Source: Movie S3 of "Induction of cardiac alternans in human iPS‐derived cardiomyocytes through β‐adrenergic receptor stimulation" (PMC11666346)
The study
The authors grow heart muscle cells from human induced pluripotent stem cells (line 201B7), assemble them into cell sheet tissues on fibrin gel, and measure contraction force and calcium. They ask how β-adrenergic stimulation with isoproterenol and other drugs affect the strength of successive beats under different culture conditions.

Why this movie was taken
It is the untreated baseline, before isoproterenol, of a before/after pair (Movies S3 and S4) viewing calcium in the tissue at higher magnification. The file is captioned as the before movie; nothing printed in the frames confirms which of the pair it is. Cells are loaded with a calcium-sensitive dye (EarlyTox kit; green, brighter when calcium rises). Confocal imaging (CQ1), 20x objective, 488 nm excitation, single panel. Images were acquired every 50 ms for 30 s; the file has 600 frames. The printed clock runs from 0 to 29 s. Scale bar 50 µm.

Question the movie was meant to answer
How does the calcium signal behave over time in the cells of the tissue before the drug, and how do successive beats compare?

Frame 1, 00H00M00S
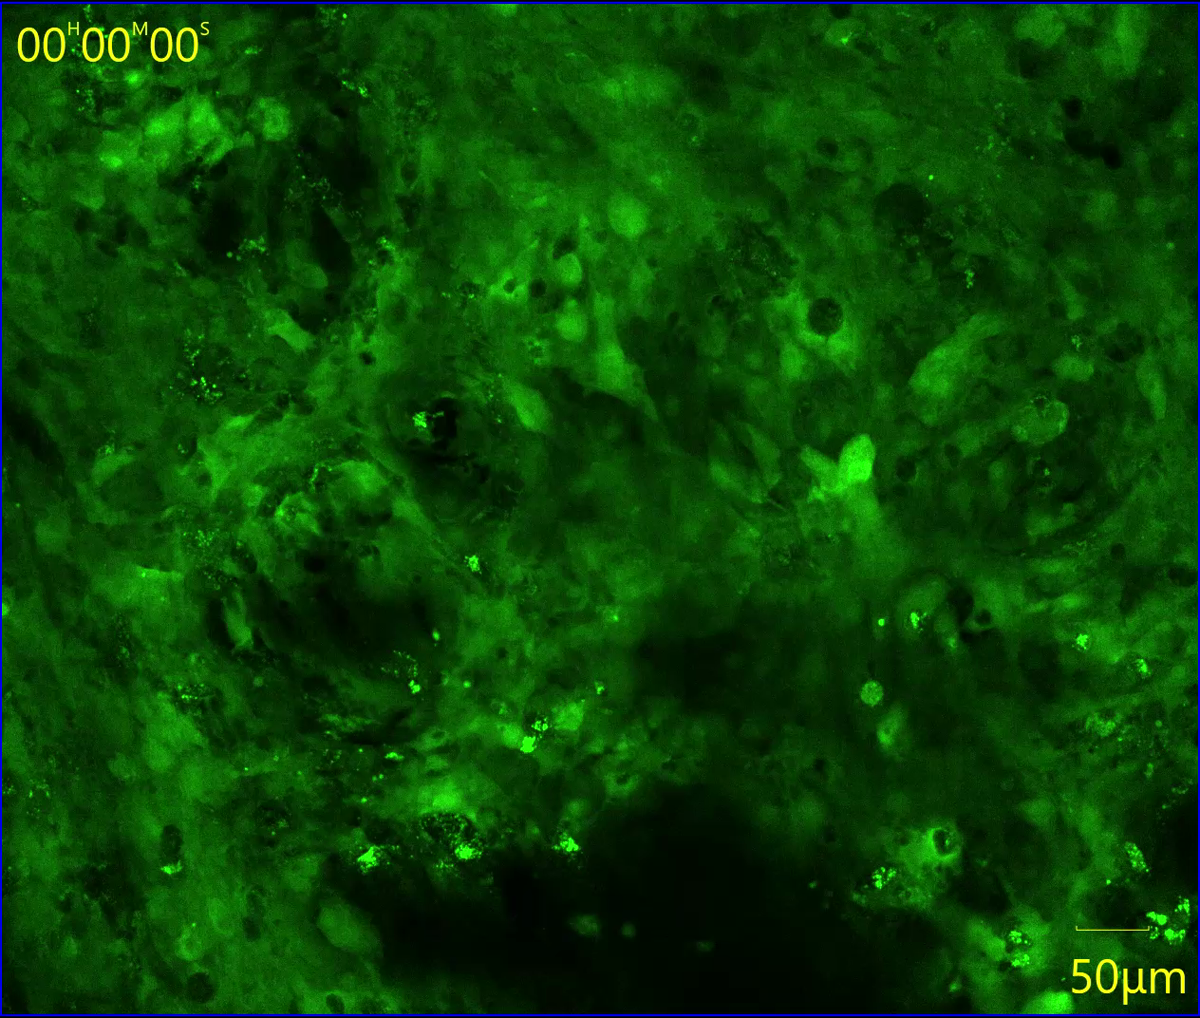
This tissue is a sheet of human iPS-derived cardiomyocytes, packed in close contact and probably mixed with some non-muscle cells. In cardiomyocytes generally, an action potential opens L-type calcium channels, the entering calcium triggers ryanodine receptors to release more from the sarcoplasmic reticulum, and the cytosolic rise drives the myofilaments. SERCA and the sodium-calcium exchanger then clear it, and gap junctions pass excitation from cell to cell. iPS-derived cells tend to be immature, with a less developed reticulum and their own pacemaking, so each beat's calcium depends on how well stores refill and channels recover since the last. The untreated recording asks whether successive transients match, as the reference for isoproterenol.

Here the cytosol of most cells carries a low to moderate, diffuse dye signal, with a few elongated or rounded cells much brighter than their neighbours. That could mean higher calcium, but equally more dye or thickness; one frame cannot separate these, nor say firmly whether the tissue is between beats. The clustered bright granules are probably dye trapped in vesicles or dying cells, so I would not read them as calcium release. The dark areas probably lack cells in the focal plane. Cells whose signal rises and falls together will reveal the beating network.

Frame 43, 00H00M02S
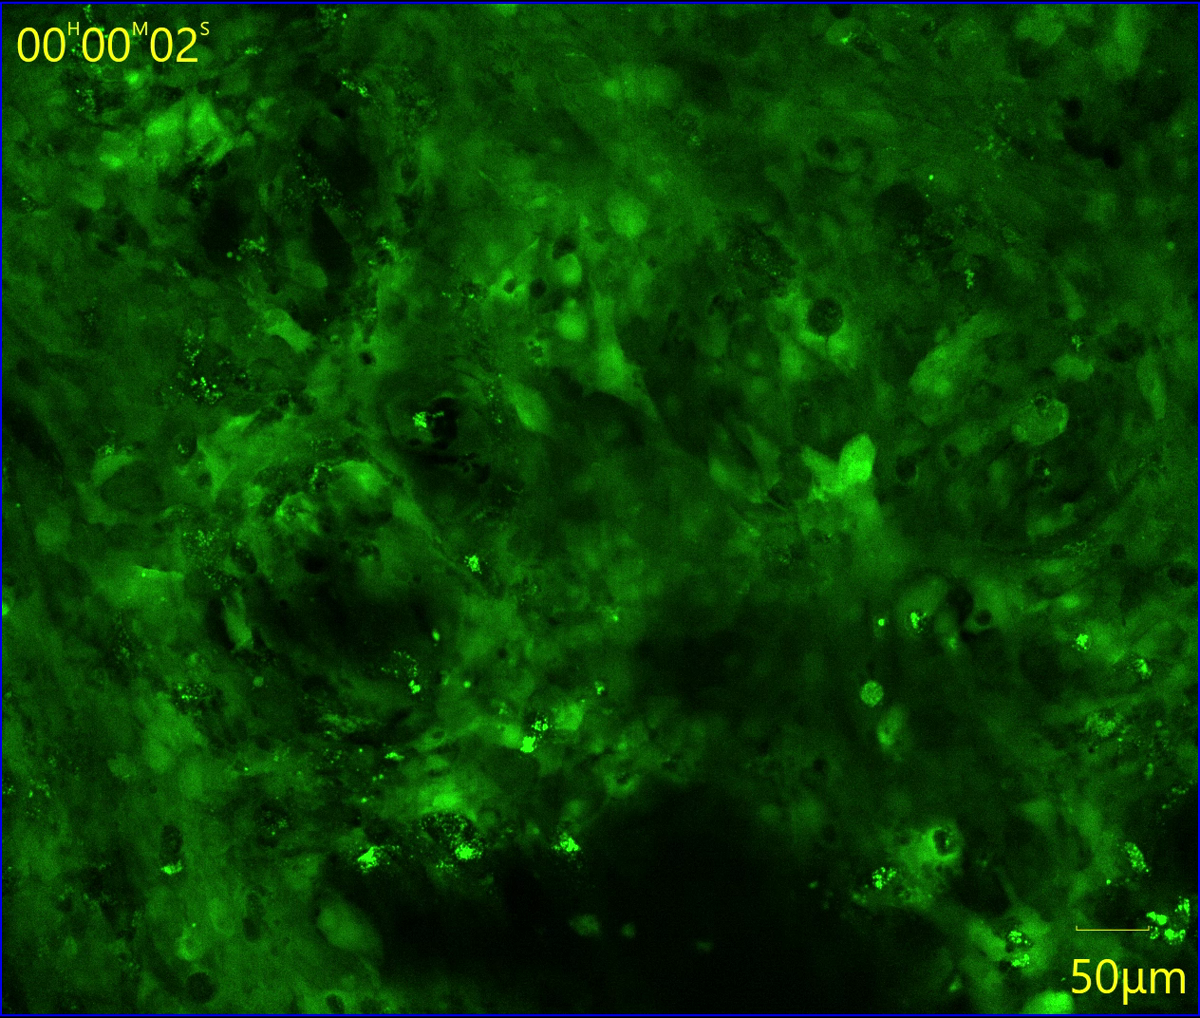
The cardiomyocytes complete one calcium transient and fire the next as a coupled sheet. Cytosolic dye signal falls across nearly all cells within about three quarters of a second, stays low for roughly a second, then climbs to its peak in about 0.1 s. The fast rise fits triggered calcium entry and store release, the slower fall fits removal by SERCA and the exchanger, and the synchrony fits gap-junction coupling. The opening frame therefore caught the tissue high in a beat, and the brightest elongated cells owed much of their signal to calcium. Small round spots fade last, probably nuclei, where calcium generally clears more slowly.

The whole field activates within about 20 ms. The sheet's outer margins appear first and its middle last, but in straight bands that cut across cells, which fits line-by-line camera readout rather than a conduction path. The granules and a few rounded cells stay bright throughout, consistent with trapped dye. The first beat's peak came before the recording, so peaks cannot yet be compared.

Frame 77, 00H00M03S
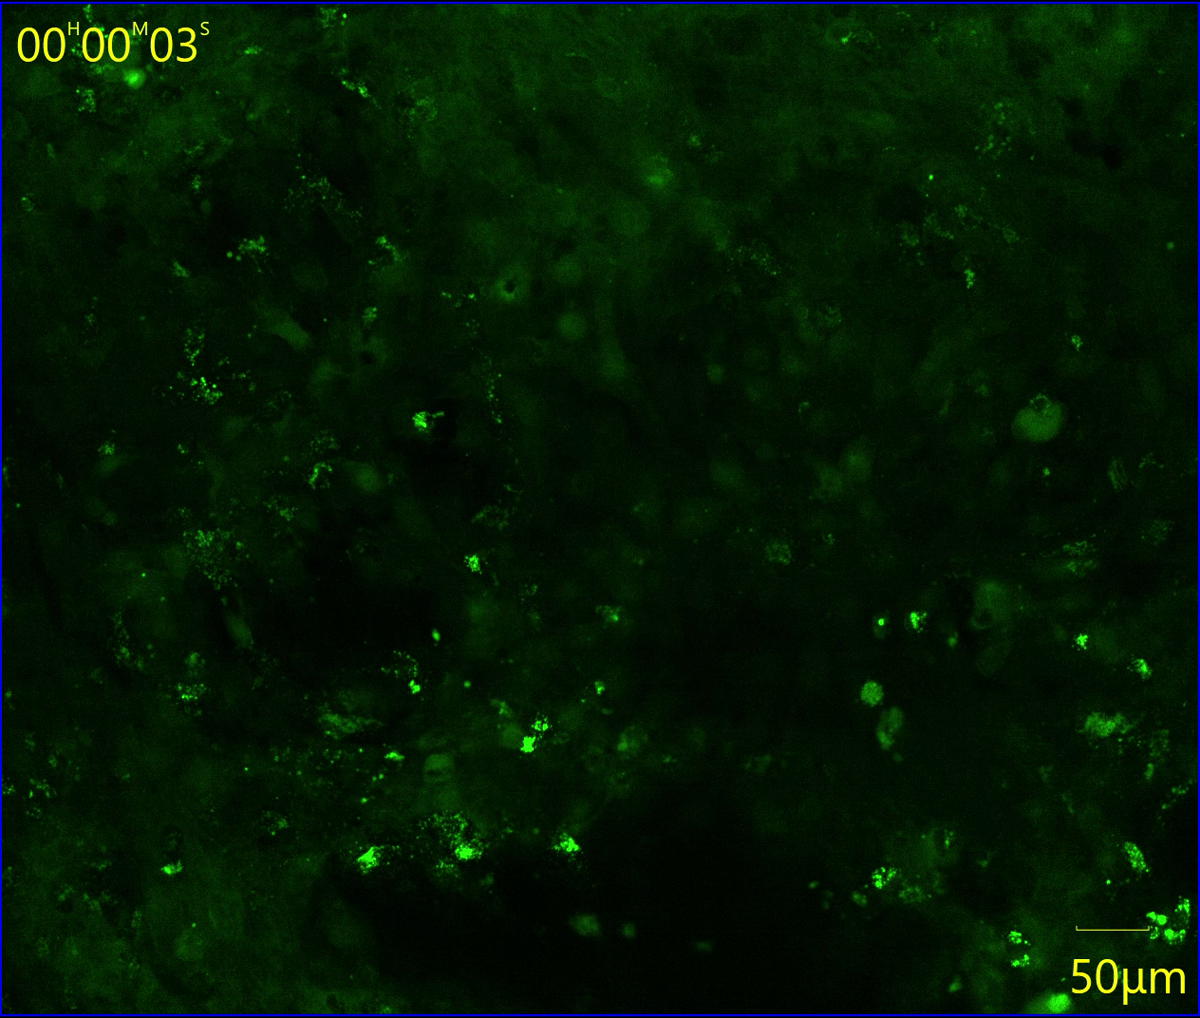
The cardiomyocytes clear their second calcium transient, rest, and appear to be starting a third. Cytosolic signal is already falling a few hundred milliseconds after the previous frame and is near its floor by about 0.8 s, much like the first decay. Removal by SERCA and the exchanger therefore looks similar from one beat to the next. The bright paired cells in the centre dim almost to their neighbours' level, so most of their brightness was calcium.

Round spots inside many cells outlast the cytosol and keep fading into the rest period, supporting slow nuclear clearance. Granules and several rounded cells remain much brighter than the resting sheet, so they probably hold more dye or are not part of the beating network.

After about a second of quiet, a faint diffuse rise returns at the sheet's margins while the centre stays dark. It has the same straight-banded pattern as the last onset and cuts across cells, so it probably reflects camera readout at the first instant of a nearly simultaneous beat. It gives no evidence of an activation path or of where the pacemaking cells lie.

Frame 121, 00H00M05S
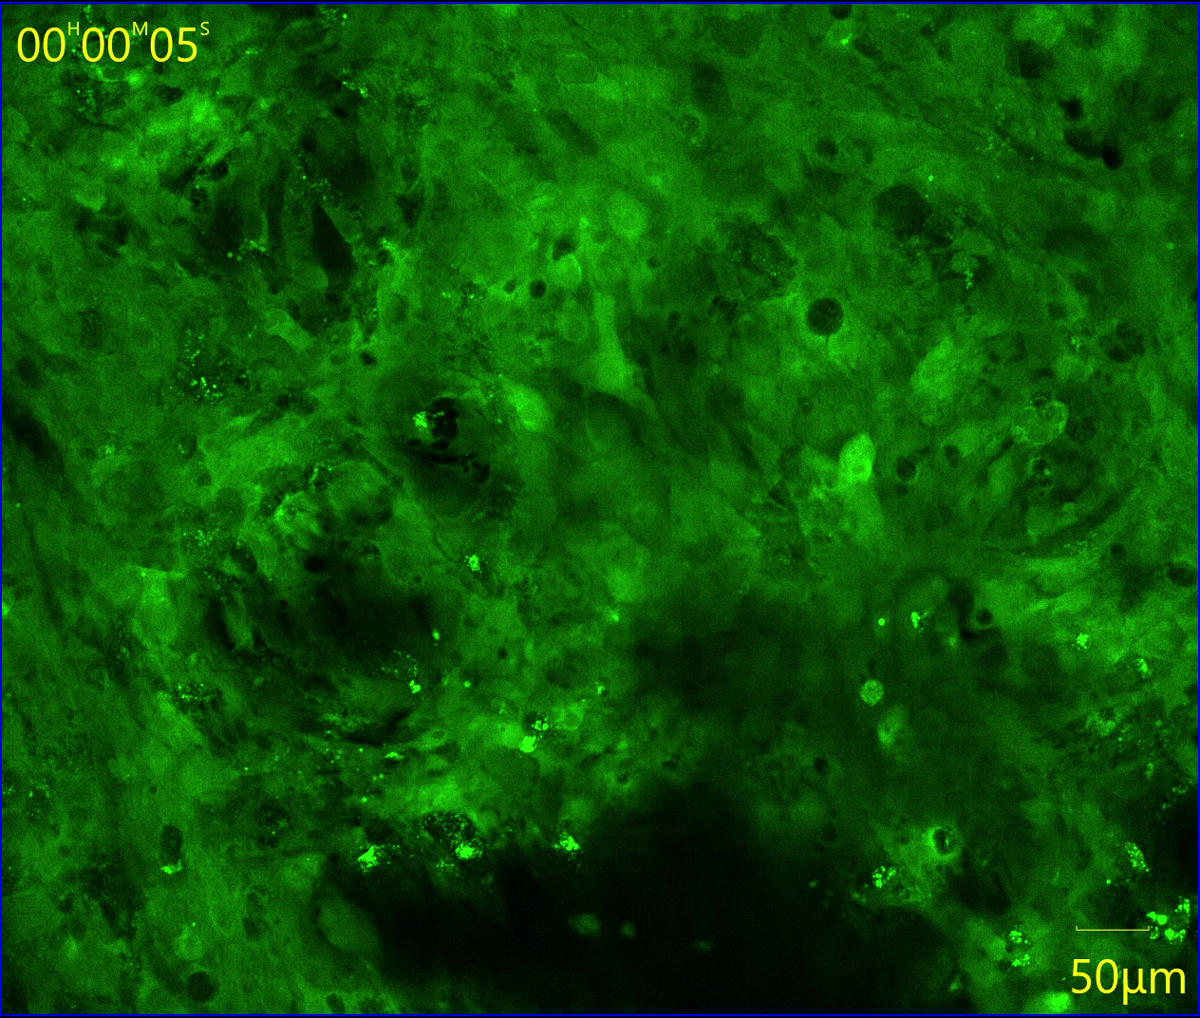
The cardiomyocytes complete a third calcium transient, confirming that the faint rise in the last note was its onset, and are now high in a fourth. The sheet peaks about 0.1 s after that onset, fades to near its floor by about 1.1 s and rests for roughly three quarters of a second. It then relights almost everywhere within about 0.1 s. Beats come 2.05 s apart, a steady rhythm so far, which probably gives the stores and calcium channels similar recovery time before each beat.

The central paired cells brighten again in both beats, so they cycle with the network. Round spots outlast the cytosol late in the third decay, whereas the cytosol dominates now, again fitting slow nuclear calcium. The blurred border of the gap also lights up, so it probably holds cycling cells out of focus.

The fourth transient is slightly smaller than the third, by about 1.5%, as the third was than the second, so there is no alternation so far. Contraction does not follow this trend: granules at the gap's edge are tugged about 0.5, 0.75 and 1.0 µm at the second, third and fourth peaks.

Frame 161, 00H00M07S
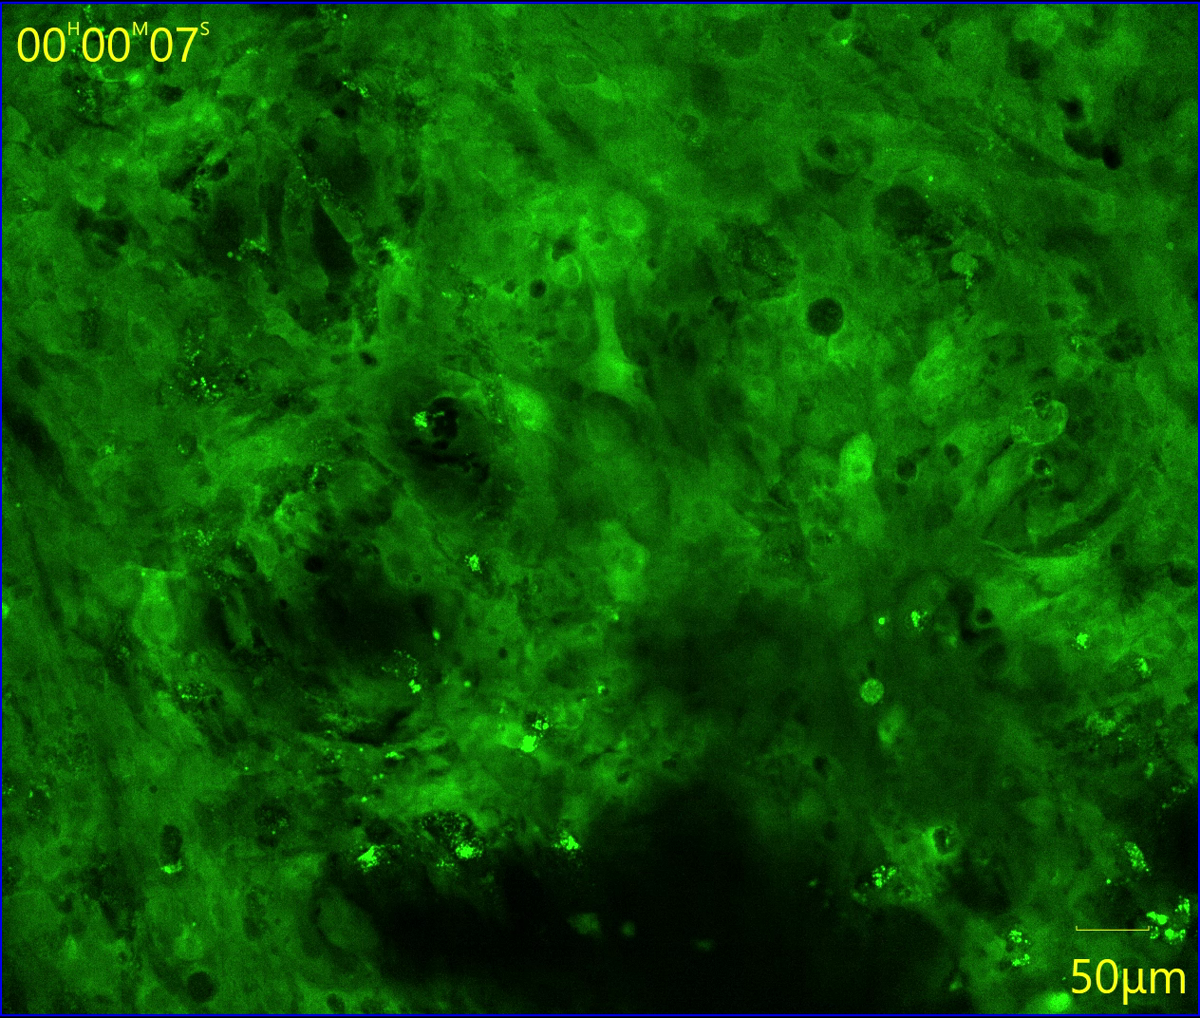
The cardiomyocytes clear their fourth calcium transient, rest, and fire a fifth about two seconds after the fourth. The sheet reaches its floor in roughly a second, stays there for more than half a second, then relights within about 0.1 s. The fifth peak is only about 1% smaller than the fourth, suggesting comparable calcium release. This frame catches it at the peak: many cells show lit cytosol around dimmer nuclei, and the central pair is less bright. Nuclear calcium therefore probably lags on the rise as well as the fall.

One cell at the edge of the gap breaks the synchrony. As the sheet fades, its curved process lights from the end touching a ring-shaped cell, and the front runs about 45 µm to the granule-rich end in 0.3 s, near 150 µm per second. That speed and the smooth front fit a regenerative calcium wave in a poorly coupled cell, whether myocyte or non-muscle. The granule-rich end stays lit for about half a second and then rests brighter than before, so calcium there may not fully recover before the next beat. Its neighbours keep fading, so it triggers no beat.

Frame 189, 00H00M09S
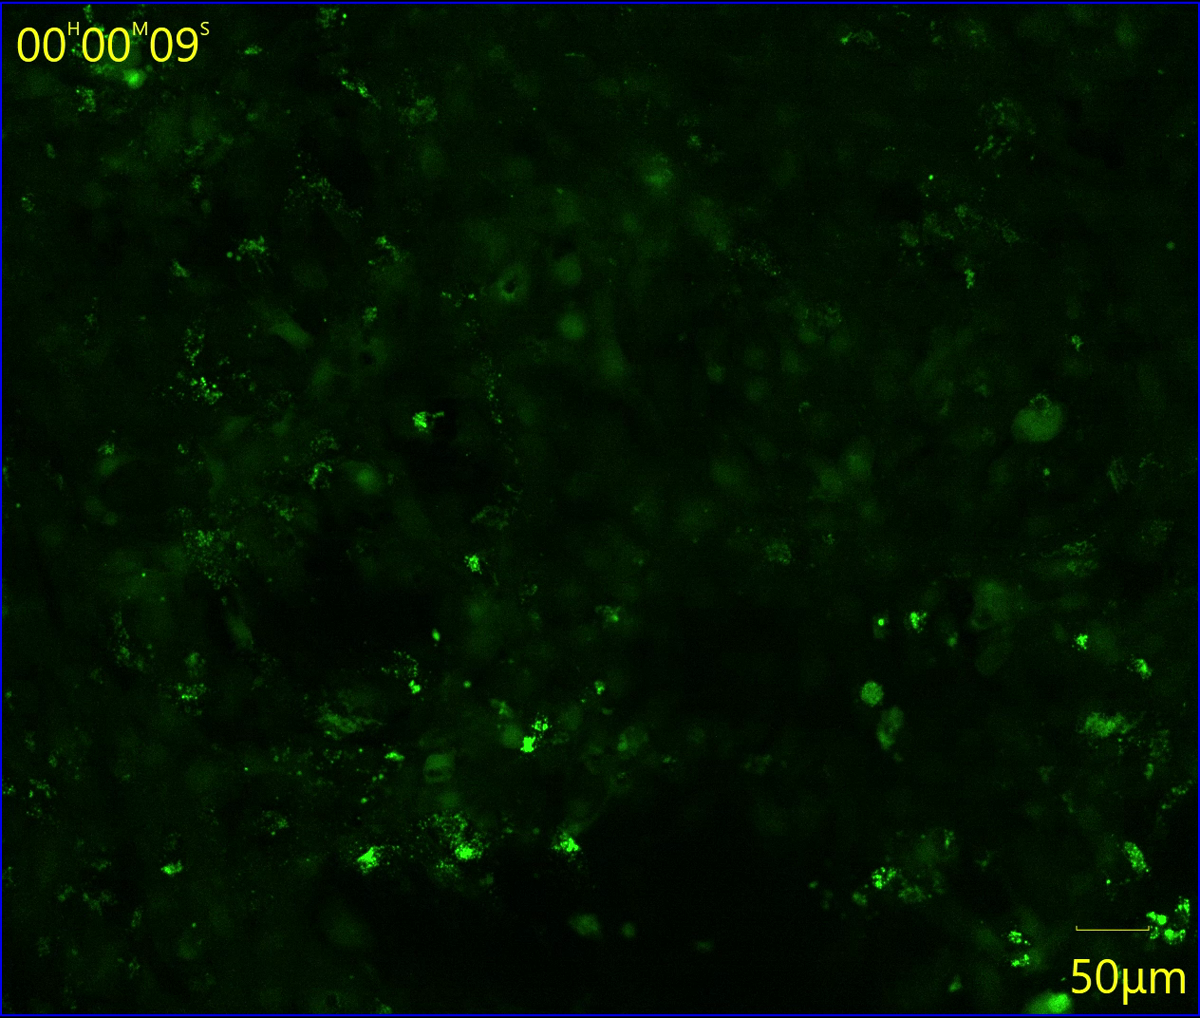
The cardiomyocytes clear their fifth calcium transient and return to rest, with no sixth beat yet. The decline is uneven: the sheet dims soon after the previous frame, fades slowly for about half a second, then drops near its floor within roughly a quarter of a second. Calcium removal probably wins only slowly while the membrane stays depolarised, then speeds up on repolarisation, when the exchanger extrudes more. Voltage is not recorded and the dye response may be nonlinear, but movement cannot explain the late drop, because granules are back within about 0.1 µm of their resting places by then.

Nuclei-sized round spots brighten as the cytosol begins to fade, then outlast it, strengthening the case that nuclear calcium lags on the rise too. The lower cell of the central pair also peaks after the sheet has started dimming.

A second cell, beside a granule-speckled one in the sheet away from the gap, flares while its neighbours fade: its signal spreads about 30 µm across it in 0.4 s, then goes out with the shoulder. This looks like another local calcium wave. The gap-edge process stays quiet this time.

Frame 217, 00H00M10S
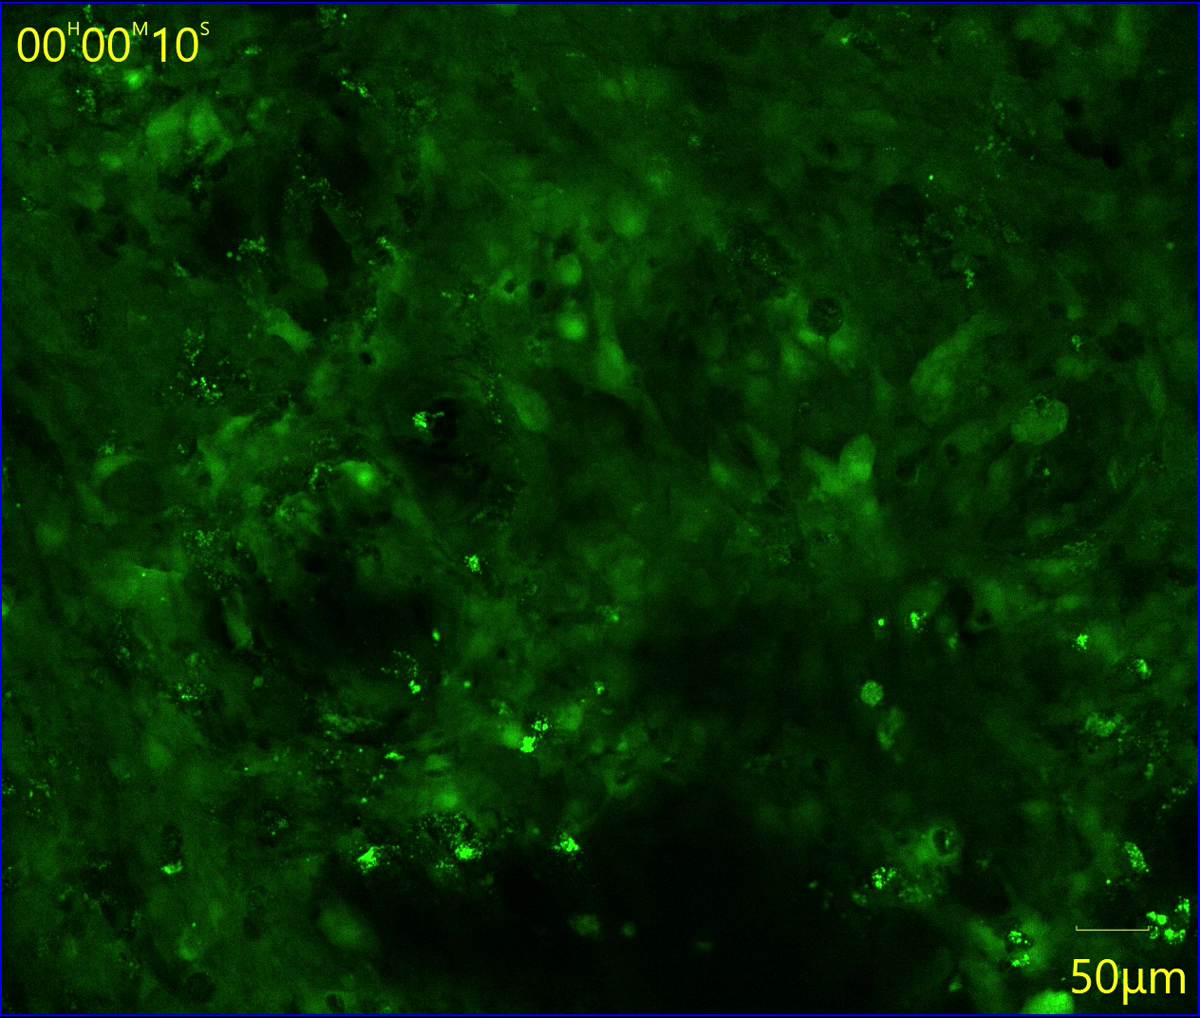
The cardiomyocytes fire their sixth calcium transient, about two seconds after the fifth, and are now partway through clearing it. The sheet stays at its floor for nearly half a second after the previous frame, then lights almost everywhere within about 0.1 s, so coupling and rhythm hold. Calcium then drops sharply over the next quarter second and more slowly afterwards. With the steep late drop seen before, this gives an early spike followed by a shoulder: probably triggered release ending, then SERCA and the exchanger working against lingering calcium entry until repolarisation. Granules at the gap's edge move only about 1.6 µm around the peak, so movement probably shapes little of this.

The central pair stays bright as the sheet dims, repeating its late timing. Around several granule clusters the cytosol stays dark while neighbours flare, consistent with cells that hold their dye in vesicles or do not cycle. The gap-edge process carries no wave, but one round cell far from the gap flares to about one and a half times its usual height for this beat, so single cells can vary while the sheet does not. The sixth peak is 1-2% smaller than the fifth.

